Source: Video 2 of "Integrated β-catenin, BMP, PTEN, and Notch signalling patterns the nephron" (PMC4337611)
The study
The authors grow embryonic mouse kidneys (dissected at E12.5) as whole-organ cultures and ask whether β-catenin signalling has a role in the nephron after it has formed from mesenchymal progenitors. They use reporter mice, inhibitors, mutants and antibody stains.

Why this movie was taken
It is part of the basic description of reporter activity; no drug treatment is mentioned for it. The kidney carries TCF/Lef::H2B-GFP, a nuclear GFP reporter of β-catenin signalling. Only the GFP channel is shown, in a single panel, in false colour (apparently black/blue for low signal through purple and orange to yellow/white for high). The ureteric bud, to which the nephron's distal end connects, is already known to express the reporter strongly; it is not labelled in the first or last frame. Segment labels with arrowheads (distal, medial, proximal) and a stage label were added by the authors from a brightfield channel that is not shown. Live imaging used a 4× objective. Printed clock 0 to 2320 min, 117 frames, about 20 min apart. Scale bar 50 µm.

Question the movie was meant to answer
Where is reporter signal seen in a forming nephron, and does its level or distribution change over time?

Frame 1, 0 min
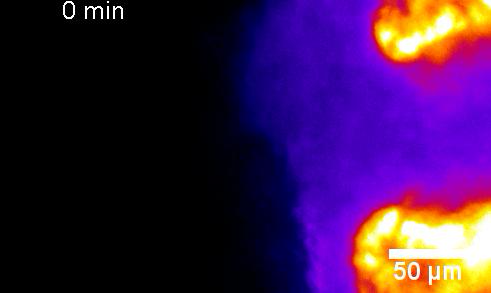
The cultured kidney grows through exchange between two tissues: the branching ureteric bud, which becomes the collecting ducts, and the mesenchyme around its tips, which holds the nephron progenitors. In work on other kidneys, bud-derived Wnt9b prompts progenitors to aggregate beneath the tips and become epithelial, forming a renal vesicle that elongates through comma- and S-shaped stages. Its distal end joins the bud, while its proximal end contributes to the glomerulus. Wnt ligands stabilise β-catenin, which enters the nucleus and activates genes with TCF/Lef; here that activity drives H2B-GFP. Because H2B-GFP is long-lived, it records recent signalling cumulatively: increases can be followed, but decreases will lag. The experiment asks whether signalling continues in the nephron once it has formed, and where along its axis.

At the start, β-catenin reporter activity is concentrated in two blunt, rounded epithelial branches reaching toward the kidney's edge, most probably ureteric bud tips given their shape and known strong expression. The mesenchyme between and around them shows only a weak, diffuse signal, some of which may be out-of-focus light from the bud at 4×. No distinct reporter-positive nephron is visible yet, although unlabelled progenitors or early aggregates could be present without being seen in this channel.

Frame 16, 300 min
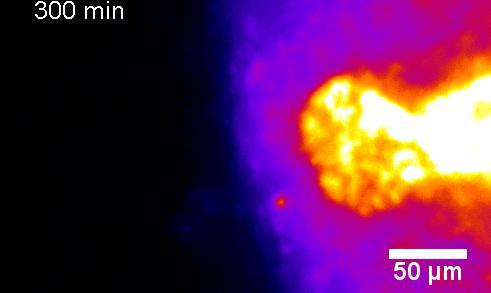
The ureteric bud tip is swelling into an ampulla, the usual prelude to branching. Its head has widened from about 65 µm at 40 min to nearly 90 µm, leaving a narrower neck behind it, with much of the expansion on one side. This probably reflects proliferation and rearrangement driven by mesenchymal GDNF acting through Ret, known from other work. The tip also moves outward, but the kidney margin moves with it, so growth, spreading and drift cannot be separated. The early disappearance of the second branch is best explained by the organ shifting in the field, not by bud fusion.

β-catenin reporter remains strongest in the bud, with the stalk brighter than the patchy tip. Rapid division could dilute stable H2B-GFP at the tip, though tissue thickness could contribute. The surrounding mesenchyme has brightened diffusely, possibly from weak reporter expression or out-of-focus bud light; no discrete reporter-positive nephron is evident yet.

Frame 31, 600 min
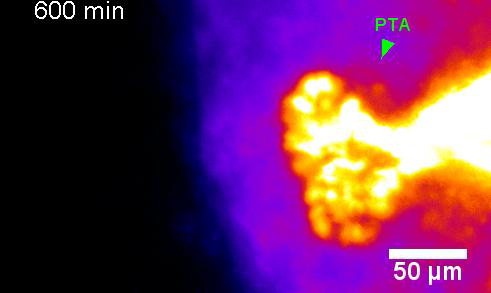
The mesenchyme has begun making a nephron: from 320 min the authors mark a pretubular aggregate (PTA), the cluster of progenitors that precedes the renal vesicle. It lies in the crook between one side of the bud tip and its stalk, the usual site of nephron induction. A weak β-catenin reporter patch stays in this crook throughout, first as stubby projections against the bud and by about 560 to 600 min as a more compact, rounded patch. It barely stands out from the bud's glow and remains far dimmer than the bud, so the aggregate has at most a little accumulated reporter. It may be the first responding progenitors, or bud cells lying out of focus; earlier work on fixed kidneys found this reporter in the bud but not in condensing mesenchyme (PMC3070816). Brief or recent signalling could still have occurred, since H2B-GFP takes time to build up.

The bud is meanwhile starting to bifurcate. Its head widens from about 85 to 110 µm, and by 600 min two unequal lobes spread sideways, with a shallow dent between them. This supports the earlier reading of the ampulla as a prelude to branching. The reporter stays strong but patchy in both lobes, probably reflecting differences between cells plus overlap of nuclei in depth.

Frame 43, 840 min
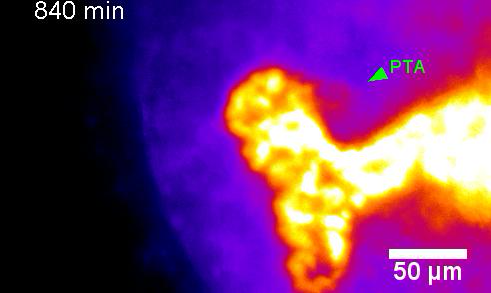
The ureteric bud has completed its split into a T shape, and its two lobes are now elongating into daughter branches. The head spans about 110 µm at 600 min and at least 140 µm by 840 min, growing steadily. The lobe away from the PTA lengthens most and tapers, suggesting that cell rearrangement accompanies proliferation. From about 760 min its end has a persistent dim centre ringed by reporter-positive cells, possibly a lumen. The branch and kidney margin advance together by 30 to 40 µm, nearly keeping their spacing, so much of this movement is organ spreading.

The PTA stays beside the other lobe, in the crook with the stalk, and the weak β-catenin reporter patch stays with it on the side against the bud. The patch travels with the lobe and remains visible as the surrounding glow falls, which makes at least some real reporter there more likely, although bud cells out of focus remain possible. It does not brighten. More than eight hours after the aggregate was first marked, a merely recent onset of strong signalling is therefore less likely. The mesenchyme and stalk dim, through thinning of the spreading culture, bleaching or both, so the bud's glow probably made up much of the earlier diffuse brightening.

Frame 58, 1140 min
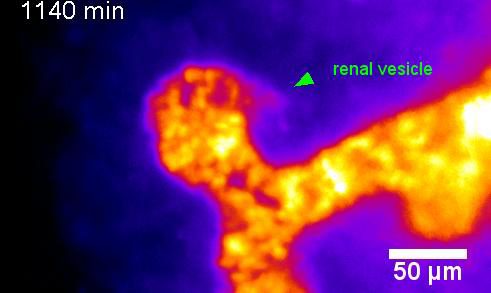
The progenitor cluster has become a renal vesicle, marked as such by the authors from 960 min, so its cells are turning into a polarised epithelium. The weak patch of β-catenin reporter persists on the side against the bud lobe, while the rest of the crook fades. By 1020 to 1140 min it forms a faint arc reaching from the lobe toward the arrowhead, making real reporter in the vesicle more likely than bud glow alone. In other kidneys the bud-facing side becomes distal, so this may be early polarity. A fixed renal vesicle reconstructed in the same study likewise carries reporter over the part joined to the bud and little at its other end. The arc does not brighten in absolute terms but dims along with the bud and mesenchyme, so strong signalling has not yet accumulated.

The bud lobe rounds into a new ampulla, widening from about 53 to 60 µm, perhaps preparing another branch. Dim gaps appear in it near the vesicle; they could be reporter-poor bud cells, lumen, or distal vesicle cells lying against or over the bud. Bud and mesenchyme dim together while the organ spreads and cells resolve better, suggesting thinning tissue or bleaching more than falling β-catenin activity.

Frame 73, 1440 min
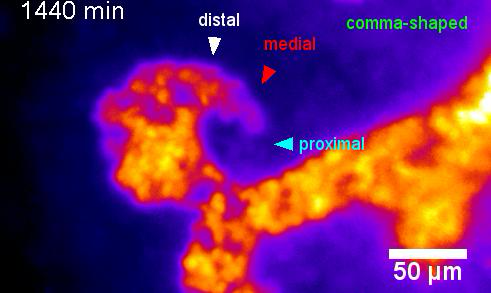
The nephron has lengthened into the comma-shaped stage, named by the authors from 1180 min, and now carries a graded β-catenin reporter along its axis. The faint arc beside the bud lobe becomes distinct by 1240 min and then curves round the crook. By 1440 min the reporter is strongest at the distal end, weaker medially and near background at the proximal marker. The arc holds or modestly gains signal while the bud and mesenchyme fade, so scattered bud light is unlikely to explain it. The nephron is probably signalling after it formed, with distal cells receiving more Wnt or responding longer, though stable H2B-GFP could also preserve an earlier difference.

The ureteric tip appears to broaden into a dimmer cap over its brighter body, while its neck becomes much thinner and dimmer. The cap merges with the distal nephron without a visible boundary, so some of it may be nephron rather than bud. Elsewhere, distal nephron cells invade the bud tip to connect the tubes, and a continuous lumen forms only at the S-shaped stage (PMC13370208); a single channel cannot show whether joining has begun here.

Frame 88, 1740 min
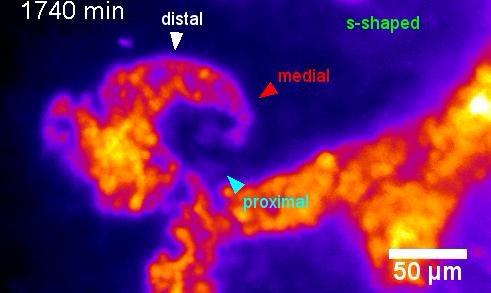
The nephron has bent into its S-shaped stage, marked by the authors from 1560 min, while its β-catenin reporter domain extends farther along the medial segment. The medial limb was a short, faint tail at 1440 min; it now hooks back into the crook. Its signal rises only modestly, but it does so while the surrounding mesenchyme fades, and it stays below the distal limb. The proximal segment stays near background. Signalling therefore probably continues in the formed epithelium as a distal-to-proximal gradient, although H2B-GFP inherited from earlier cells could contribute. Low proximal activity would fit that end's podocyte fate, known from other work. The space inside the curve widens from about 28 to 47 µm as the bud tip moves outward, so lengthening and organ spreading both shape the arc.

Strongly reporting cells now run from the bud into the inner distal limb, consistent with tubule connection but not proof of it. A cleft splits the dim cap over the ureteric tip: part belongs to the distal nephron, while the small outer ring may be a second nephron or a bud outgrowth.

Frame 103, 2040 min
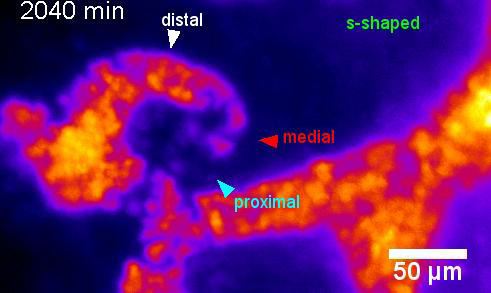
The S-shaped nephron is stretching while keeping its β-catenin reporter gradient: strong and patchy distally, intermediate medially, near background at the proximal marker. The reporter-positive limb still hooks back into the crook, and its tip forms a slightly stronger cell patch as the bud stalk dims. Medial signalling therefore probably persists, though stable H2B-GFP makes a modest rise weak evidence of new activity. From 1880 min the authors place the medial marker farther round the bend, so some of what I called medial may be distal.

The bud tip moves outward about 25 µm and the enclosed space widens from about 47 to 63 µm, while the medial bend barely shifts. The distal limb is thus drawn out by growth, organ spreading or both. Strongly reporting cells still run from bud to limb. The bud neck becomes thin and dim, from stretching or defocus; detachment cannot be inferred.

The outer ring loses its dim centre and becomes a brighter, protruding knob, slightly favouring a bud outgrowth over a second nephron.

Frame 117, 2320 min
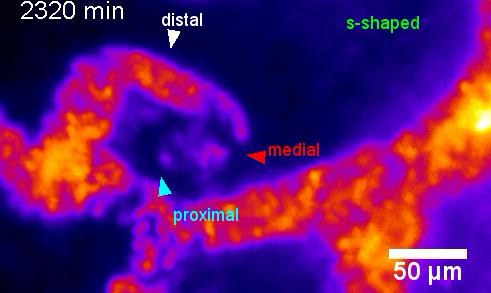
The S-shaped nephron keeps its polarised β-catenin activity as its proximal part extends. From 2080 min the authors move the proximal marker in steps, by about 37 µm in all, back toward the bud neck, while the medial marker shifts only about 14 µm. From about 2120 min, weak reporter patches become clearer between these markers. The interior of the curve is therefore probably not empty but holds reporter-poor medial and proximal epithelium, though this channel cannot outline it. The patches are brightest near the medial marker and fade to near background proximally, so the gradient persists. They may reflect weak medial signalling, inherited H2B-GFP or cells entering focus.

The distal limb straightens and tapers, and its hook separates from the inner medial patch, more likely through a reporter-poor or out-of-focus stretch than a break. The distal limb holds nearly the same reporter level while the bud tip dims by about a tenth, so nothing here suggests that distal signalling is shutting down; stable H2B-GFP would hide an early decline. The outer knob runs out of the field as the bud moves outward, so whether it is a bud outgrowth or a second nephron stays open. Strongly reporting cells still link bud and distal limb, but a shared lumen remains unproven.

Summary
The ureteric bud induces nearby mesenchymal progenitors to form a nephron, probably using Wnt signals, as known from other kidneys. Nuclear β-catenin with TCF/Lef drives stable H2B-GFP, so the reporter integrates signalling over hours. The bud reports strongly throughout. Its tip swells by 300 min, begins to bifurcate by 600 min and forms a T by 840 min. A pretubular aggregate, marked from 320 min in the crook between tip and stalk, shows only a weak reporter patch against the bud. The authors mark a renal vesicle from 960 min; by 1140 min a weak reporter arc extends from its bud-facing side. The arc becomes distinct around 1240 min, after comma-stage labelling begins at 1180 min, and is graded by 1440 min. The S-shaped nephron, marked from 1560 min, carries reporter farther along its medial segment by 1740 min. To 2320 min it lengthens while staying strongest distally, weaker medially and near background proximally. Reporter-positive cells link it to the bud, but tubule fusion is unproven.

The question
The movie answers this partly. Its distribution is clear: reporter is highest distally, intermediate medially and near background proximally (1440, 1740 and 2320 min). It also changes: the aggregate has only a weak patch that barely exceeds the bud's glow at 600 min, a faint bud-facing arc appears by 1140 min, and signal then builds distally and extends medially. The gain is modest in absolute brightness but occurs while bud and mesenchyme fade. Later the pattern persists, with the distal limb holding its level as the bud tip dims slightly. Because the domain grows after the vesicle stage, signalling probably continues after the nephron forms. One kidney, stable H2B-GFP, bleaching, defocus and a display that saturates in the early bud prevent firm conclusions about absolute levels or declining activity. Segment boundaries rest on brightfield labels, and the bud–distal boundary is unclear. Without perturbation, function is untested.

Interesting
1. The nephron's weak reporter lies on the bud-facing side from the aggregate and vesicle stages, before the comma stage is named. Bud contact may set its polarity. I am moderately sure of the pattern at the vesicle stage, less so earlier, where out-of-focus bud cells could contribute, and unsure of the cause. Destabilised reporters, distal markers and local Wnt inhibition or bud separation would test it.

2. The bud tip is dimmer than its stalk at 300 and 600 min, but by 1740 min the bright body of the tip exceeds the fading stalk. A control kidney from the same study does not show consistently dim tips. The early difference may therefore reflect stalk thickness or focus more than weaker signalling or dilution of H2B-GFP by division. Confidence in a biological difference is low. Confocal imaging with a constitutive nuclear marker, division tracking and *Axin2* transcript staining would separate these.

3. The distal limb lengthens and straightens from 1740 to 2320 min as the bud tip moves outward and the medial bend shifts little. The attached tip may pull on the nephron, but growth and culture spreading compete as explanations. I am confident of the shape change, not of traction. Laser severing and cell tracking in all-cell-labelled kidneys would test recoil, division and rearrangement.

